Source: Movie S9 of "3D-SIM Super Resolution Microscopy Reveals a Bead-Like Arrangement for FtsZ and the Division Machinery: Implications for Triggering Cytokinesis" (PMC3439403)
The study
The authors use 3D-structured illumination microscopy (3D-SIM), a super resolution light microscopy method, to examine how FtsZ is arranged in the Z ring, the ring it forms at the division site, in Bacillus subtilis and Staphylococcus aureus.

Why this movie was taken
It is one of the longer time-lapses, made because the earlier 1 min movies were short. Live B. subtilis strain SU570, in which ftsZ-gfp replaces the normal ftsZ gene, so all FtsZ carries GFP; grown in PAB at 30°C. Greyscale shows FtsZ-GFP; brighter means more signal. One Z ring is shown as a 3D rendering in a box with axes in µm (Z vertical, Y across, X in depth; labels every 0.5 µm). Resolution is about 118 nm in x-y and 280 nm in z. One 3D-SIM image per minute over 10 min (OMX V3); fluorescence was normalised at each time point. The coloured bar at lower right marks time; no clock is printed.

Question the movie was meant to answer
How is FtsZ-GFP distributed in a Z ring, and do its distribution and the ring's dimensions change or stay the same over minutes?

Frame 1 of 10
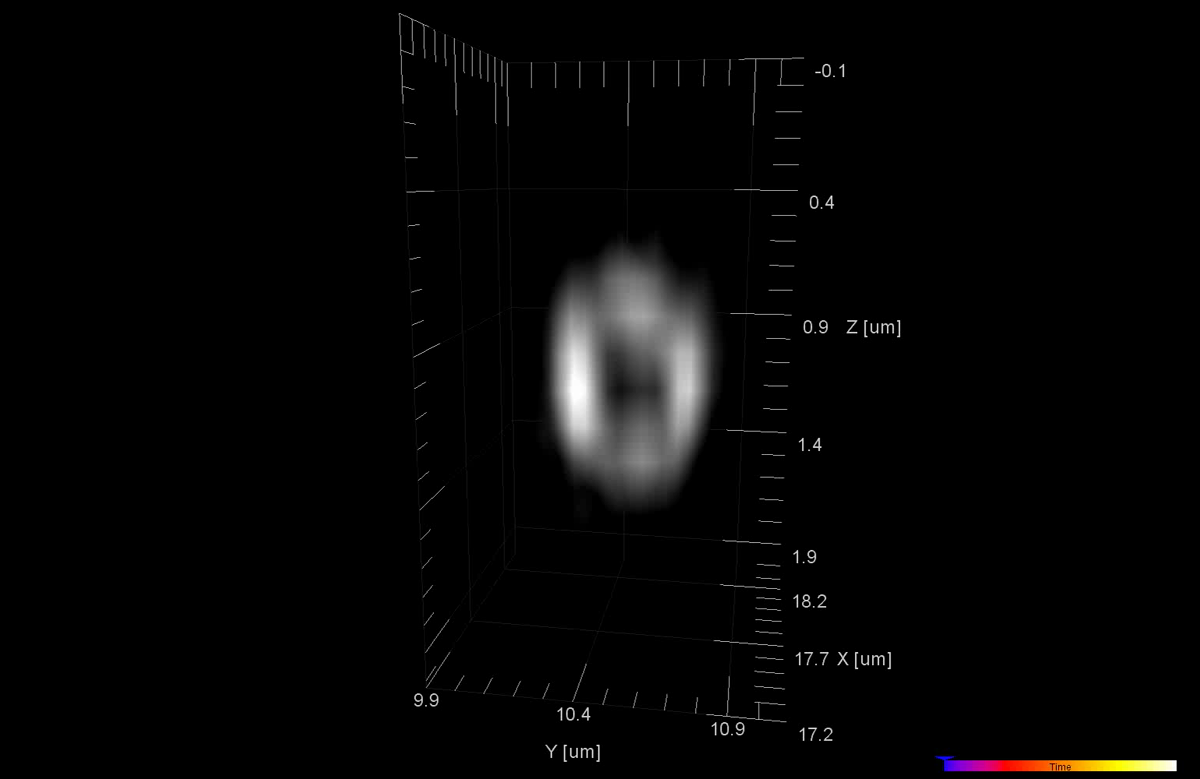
The cell has assembled FtsZ, a tubulin-like GTPase, into a Z ring under the membrane at its division site. From other work, FtsZ polymerises with GTP into short protofilaments, which FtsA and SepF tether to the membrane. GTP hydrolysis promotes their disassembly, so subunits exchange with the cytoplasmic pool within seconds. The ring recruits the septal wall-synthesis machinery, and the septum then grows inward as the ring narrows. Because all FtsZ here carries GFP, brightness reports local FtsZ amount. One image per minute tests whether FtsZ-rich regions persist or are remodelled, and whether constriction proceeds meanwhile; normalisation means total FtsZ cannot be compared between times.

At the start, the ring is assembled and open, with FtsZ around the periphery and a dark centre where the septum has not closed. FtsZ is unevenly distributed: one flank is strongest, the opposite flank weaker, and the top and bottom fainter still. Poorer axial resolution stretches the ring vertically and may dim its top and bottom, but it does not readily explain unequal flanks. FtsZ density therefore probably varies, perhaps through clustered protofilaments. The signal dips between these regions without clear gaps. The ring spans roughly 0.6 µm across, so constriction may have begun, but one frame cannot establish that.

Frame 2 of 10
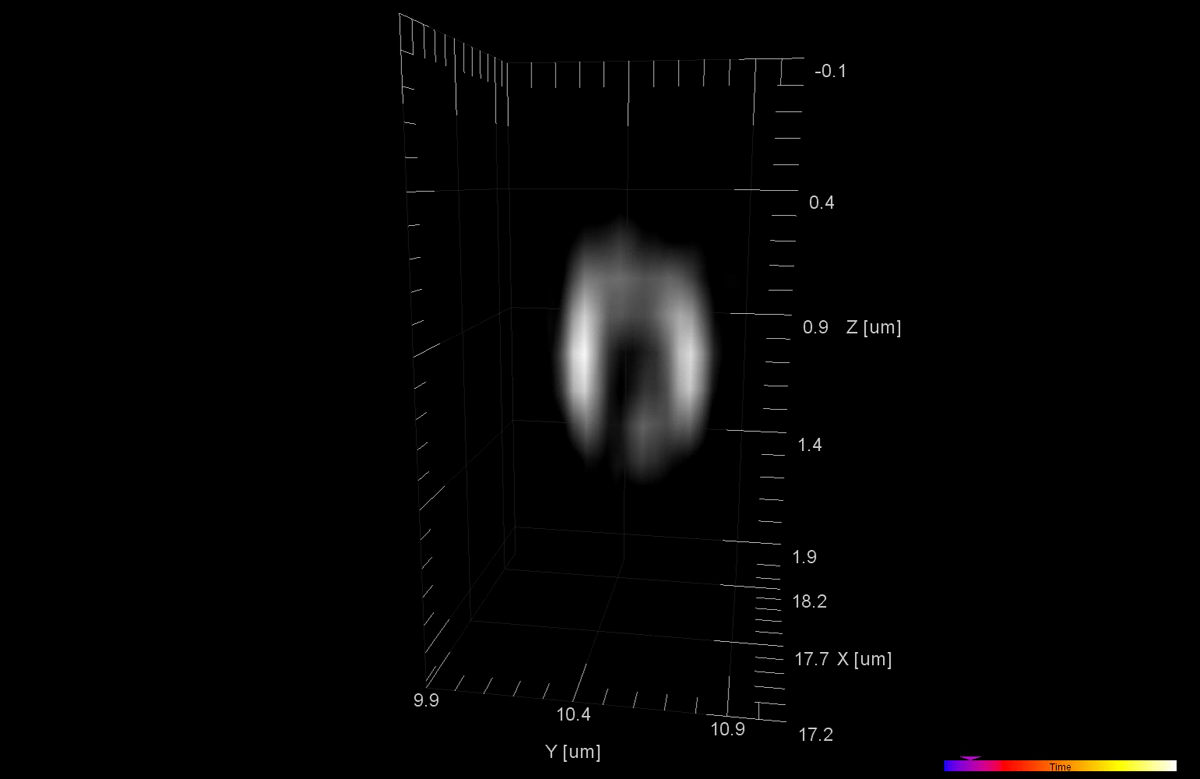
The Z ring has redistributed its FtsZ within a minute while staying open and about the same width. The two flanks, unequal before, are now nearly matched, and FtsZ has thinned along the bottom, leaving a dark gap between one flank and a faint remaining patch that now lies nearer the other flank. Normalisation cannot create these changes, because they are differences within a single ring. The gap probably marks local net loss of protofilaments, though sparse FtsZ could remain below the visible level, and the poor axial resolution makes this region less certain than the flanks.

From other work, subunits turn over in seconds and FtsZ filaments treadmill around the B. subtilis division site at tens of nanometres per second, so a minute allows extensive remodelling. This interval cannot separate treadmilling from disassembly and reassembly in place. The top and bottom edges moved up together, suggesting drift rather than constriction.

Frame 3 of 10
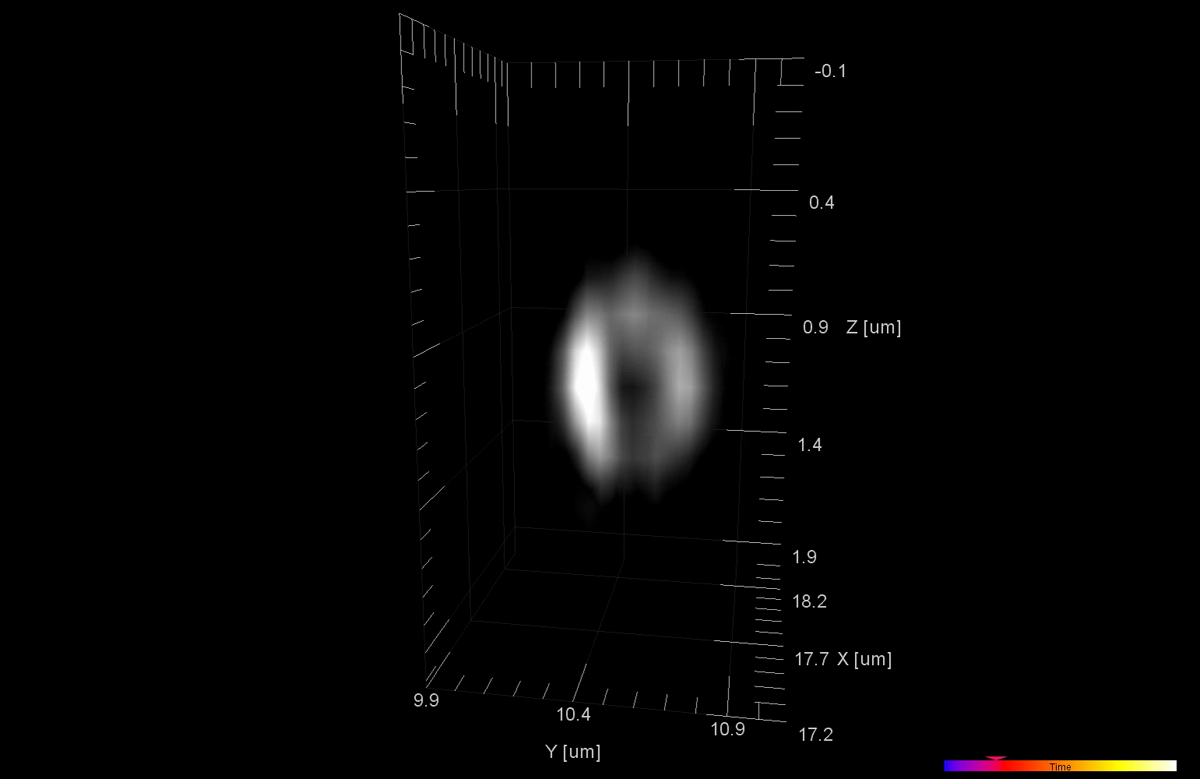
The Z ring has remodelled again: FtsZ is now strongly skewed toward one flank, and the bottom gap has partly refilled. The near-match between the flanks lasted no more than about two minutes. One flank is now bright enough to saturate the display, while the opposite one is much weaker. This contrast within one ring reports a real shift in relative FtsZ, but normalisation hides whether the bright flank gained protofilaments, the other lost them, or both.

Along the bottom, the separate patch has given way to faint, more continuous signal joining the flanks. FtsZ probably reoccupied the sparse stretch, by new assembly from the cytoplasmic pool or by filaments treadmilling in, so the gap was not a lasting break, though axial blur could contribute.

The ring's width is essentially unchanged. Its top and bottom edges both moved down, again suggesting drift. The central opening looks smaller and hazier, but without a narrower outer ring this is not evidence of constriction.

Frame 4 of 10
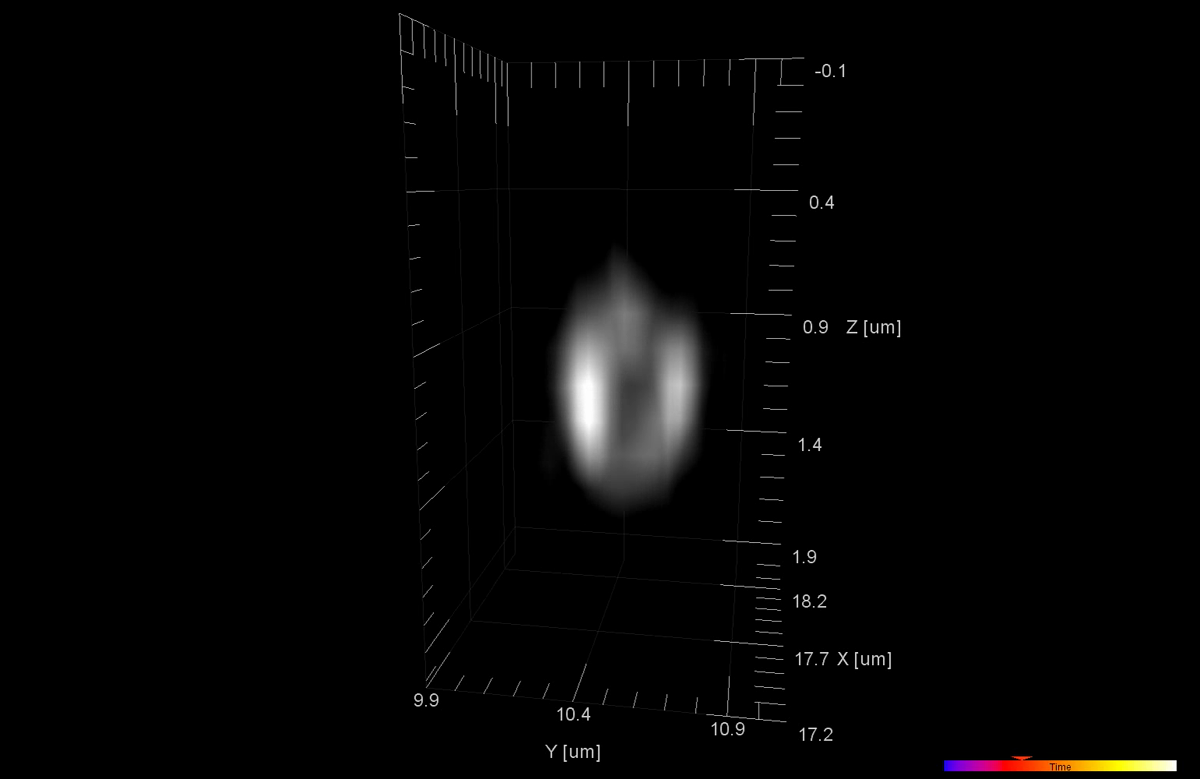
The Z ring keeps remodelling, but its skew toward one flank persists and has eased only at the peak. The opposite flank is brighter at its centre and has become a tighter band, yet the richer flank still holds the same share of the signal, about 1.4 times its partner's. The imbalance therefore lasted at least a minute, so FtsZ enrichment on one side can outlive a single frame although subunits exchange faster than that. Along the bottom, FtsZ now forms a continuous arc where a small notch remained, which strengthens the earlier reading that the gap was temporary. Meanwhile the signal between the top and the weaker flank has thinned to a notch, so different sectors appear to gain and lose FtsZ at the same time. Protofilament turnover or treadmilling could do this; which dominates is not resolved, and the axial blur makes the top and bottom least certain.

The ring is also slightly narrower. Its outer width fell by about 40 nm in this interval, and its flank peaks are now about 0.34 µm apart, compared with 0.42 µm at the start. A single flank can be located more finely than the distance at which two structures can be told apart, so this may be the first sign of constriction. FtsZ thinning at the weaker flank's edge could also contribute, and the ring is no shorter.

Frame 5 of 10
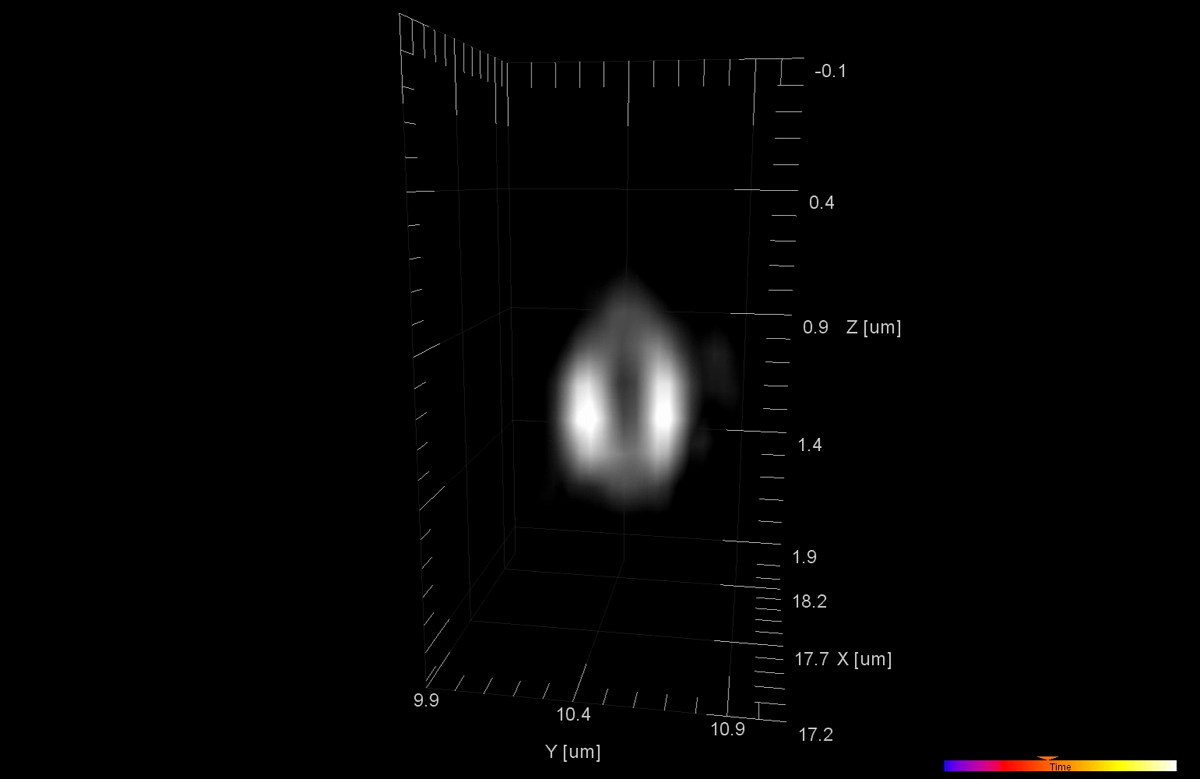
The Z ring has shifted FtsZ back to a near-balance, with the once weaker flank now about as bright as its partner. Both saturate the display, so their exact ratio is hidden. The ring was also nearly balanced at frame 2, so the skew was a passing state, as expected if protofilaments keep turning over or treadmilling. The notch between the top and the recovering flank has filled too, while the top sector has faded relative to the flanks. FtsZ still surrounds a dark, open centre.

The narrowing has continued, which makes constriction the likely cause. The flank peaks drew together by roughly 50 nm to about 0.29 µm, mainly because the recovering flank moved inward, and they have come closer at every time point since 0.42 µm at the start. The outer width has fallen from about 0.56 to 0.45 µm, so the outside of the ring shrinks along with the opening. A steady trend of this size through changing flank balance is hard to explain by FtsZ redistribution alone, which would be expected to move the edges both ways. The ring is shorter too, its top edge having dropped while the bottom barely moved, but that change is below axial resolution. The faint patches beyond the recovering flank are probably reconstruction noise, not a second FtsZ structure.

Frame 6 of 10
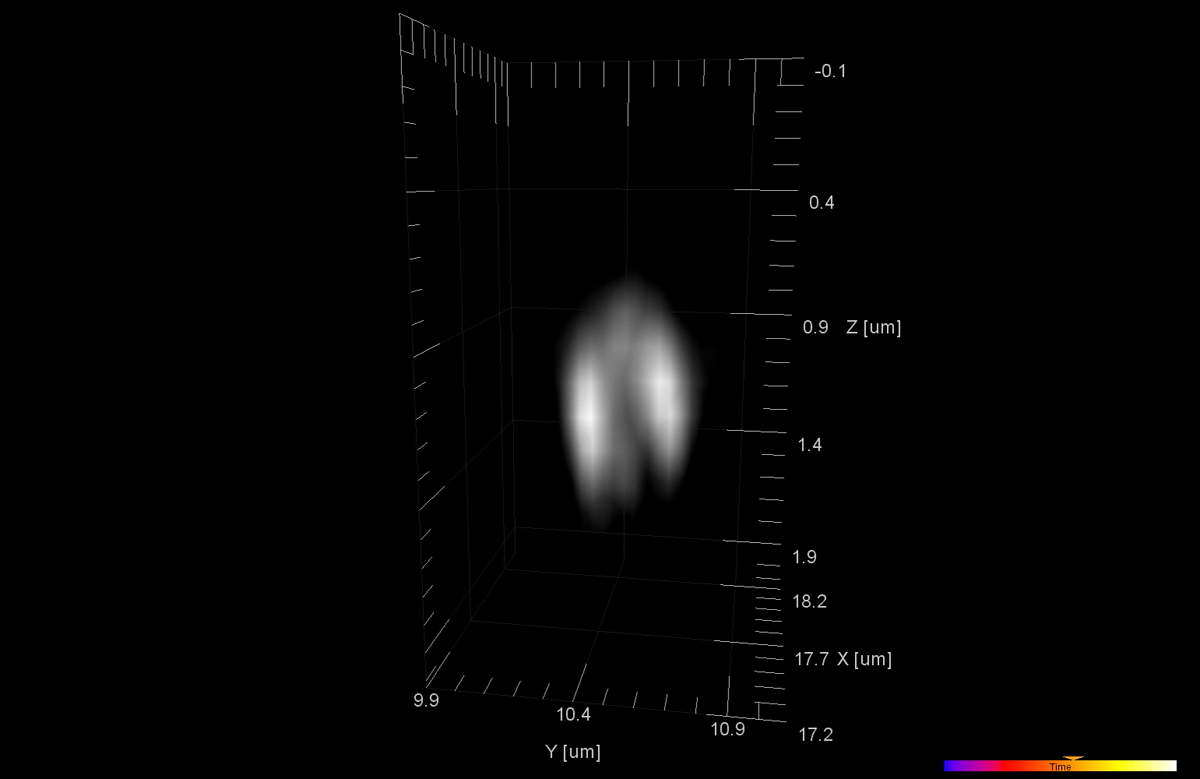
The Z ring has lost FtsZ from part of its lower arc again, so that sector has thinned, refilled and thinned within a few minutes, while the upper bridge has brightened relative to the flanks. The continuous bottom arc of the last frame is now split by a dark notch beside the recently recovered flank, leaving a faint strand nearer the other. The recovered flank's FtsZ peak has also shifted toward the top, while the opposite flank's signal reaches further down. Local protofilament loss, with treadmilling or reassembly elsewhere, could produce this, but one-minute sampling cannot show which path the subunits took.

The ring is still narrowing, though slowly in this interval. The flank peaks are about 0.27 µm apart and the outer edges about 20 nm closer, a step too small to count alone but in the same direction as every earlier one. The lower edge extends slightly further down, as expected if FtsZ lengthened along one flank's lower end or if axial position varies between images, so it does not contradict constriction. The centre is hazier, with less contrast against the flanks. An opening this small approaches the resolution limit, so the haze is not evidence that the septum has closed.

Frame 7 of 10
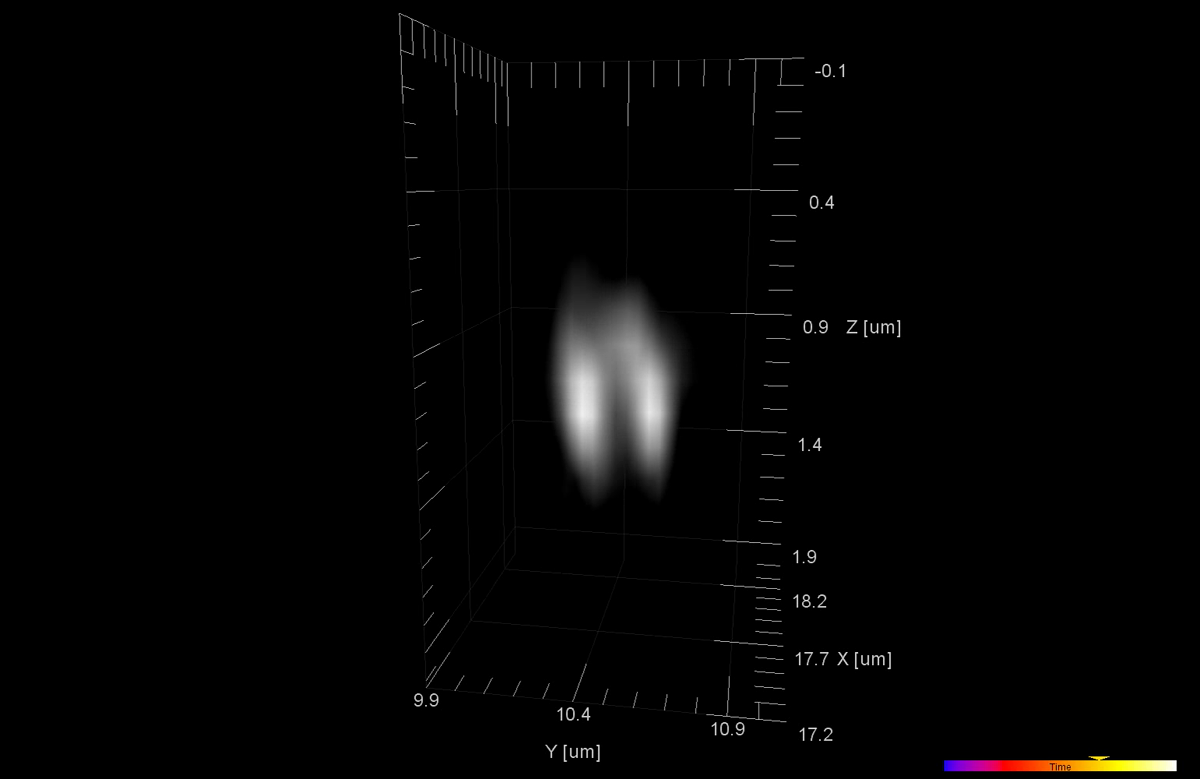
The Z ring has lost its visible FtsZ along the bottom, so the notch has widened into a gap between the flank tips. The faint strand there has gone, while FtsZ still bridges the flanks through the upper arc, making the ring look like an inverted horseshoe. This sector has now thinned at least twice, which fits repeated local loss and replacement of protofilaments, though axial blur could hide sparse FtsZ.

The flank whose peak had shifted toward the top now peaks level with its partner, so that displacement lasted about a minute. Above the partner flank, a new faint extension could be added FtsZ or reconstruction noise.

The ring has narrowed again, its flank peaks closing by roughly 20 nm to about 0.25 µm and its outer width by about 35 nm to 0.40 µm. Opening and outer edge have both shrunk over six minutes while the flank balance went back and forth, so constriction now explains the trend better than redistribution does. The lower end has drawn up by a little under 0.1 µm while the top stayed put, which agrees but is below axial resolution and partly reflects FtsZ lost at the bottom. The whole ring has also shifted sideways slightly, so which flank moved more is uncertain.

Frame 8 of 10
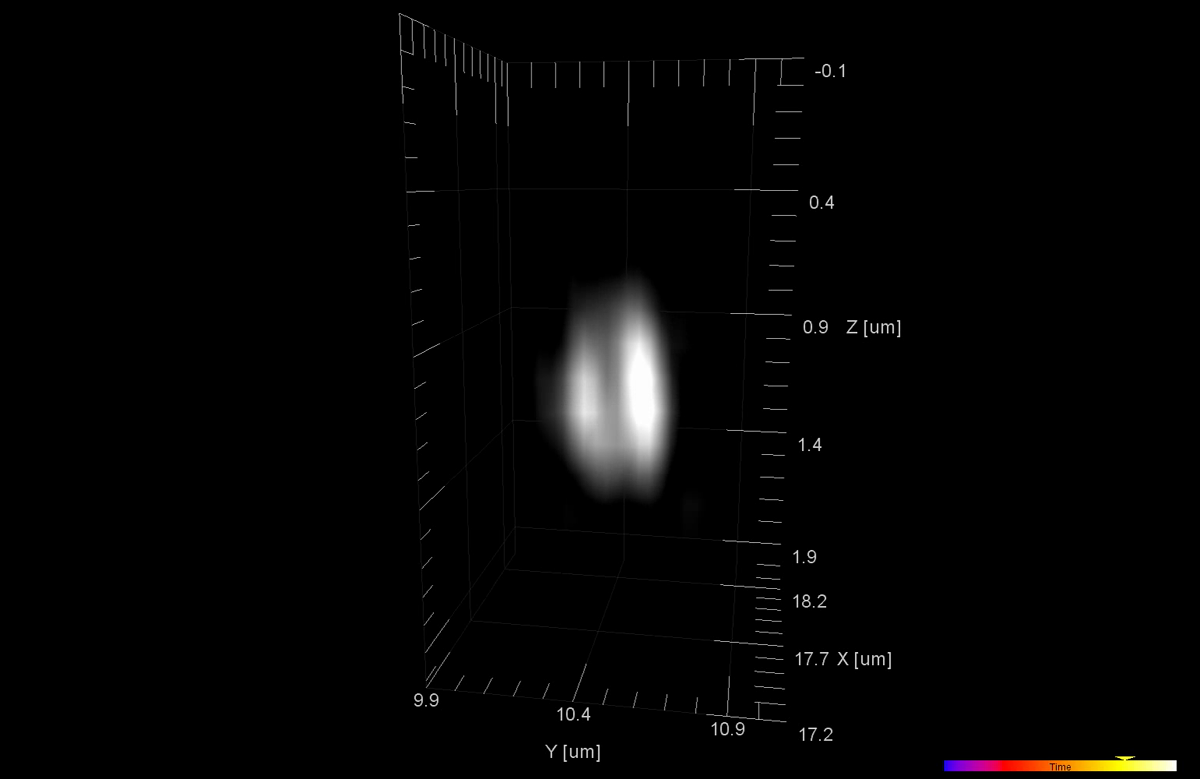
The Z ring has reversed its skew: FtsZ is now richest on the recently recovered flank, which saturates the display, while the flank that dominated early on is weaker. An FtsZ-rich region is thus not fixed to one side, as expected if protofilaments treadmill or exchange around the ring.

FtsZ also rejoins the flanks along the bottom, while the upper bridge has dimmed relative to it, so the inverted horseshoe lasted about a minute. The extension above the weaker flank has largely gone, and a faint bulge has appeared outside that flank. Such brief, dim features may be sparse FtsZ or reconstruction noise.

The flank peaks have drawn together by roughly another 40 nm, mainly on the richer side, to about 0.21 µm. Their spacing has halved since the start, a change of about 0.2 µm that exceeds the lateral resolution, and the outer width has fallen by a third. Constriction is therefore the best explanation, probably with the septum growing inward under the ring, although no wall or membrane label shows it. The main body is no shorter in this interval. Haze between the flanks does not show septum closure, because an opening this narrow is barely resolved.

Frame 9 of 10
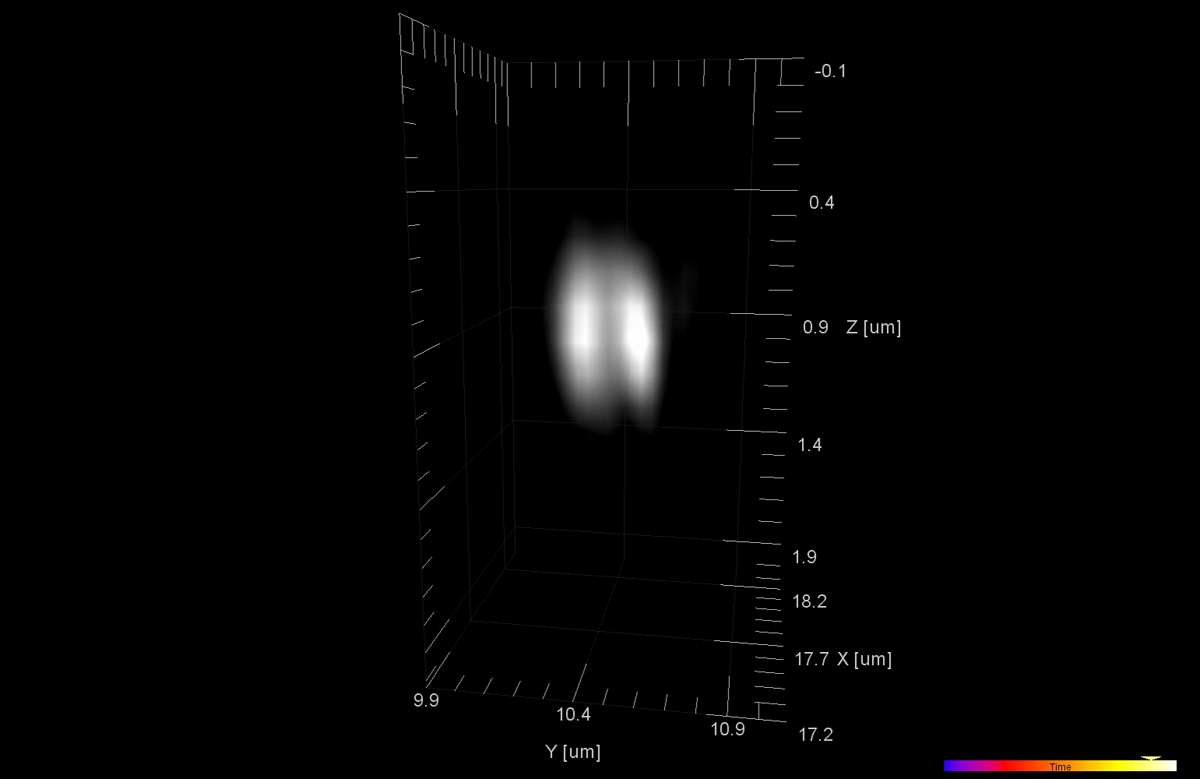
The Z ring has returned to near-balance, with the weaker flank regaining relative FtsZ until both flanks saturate the display. The last reversal of the skew therefore lasted no more than about two minutes. FtsZ enrichment has now passed from one flank to near-balance, to the other flank, and back, which fits continual treadmilling or exchange better than a fixed pattern of protofilaments.

The upper bridge has regained FtsZ on the recovering side, while the lower arc has thinned to a notch beside the other flank. That lower sector is again among the most changeable, though axial blur limits certainty. The bulge outside the recovering flank has disappeared, so it was probably noise or short-lived sparse FtsZ.

The ring remains constricted, and this interval adds only a small further step: the flank peaks are about 0.19 µm apart and the outer half-maximum width about 0.36 µm, down from 0.42 and 0.56 µm at the start. The ring has also become shorter, bringing its total loss of height to about 0.3 µm, so it has shrunk in both directions as a closing ring should. The whole ring moved up by roughly 0.3 µm, which indicates cell or stage drift rather than division.

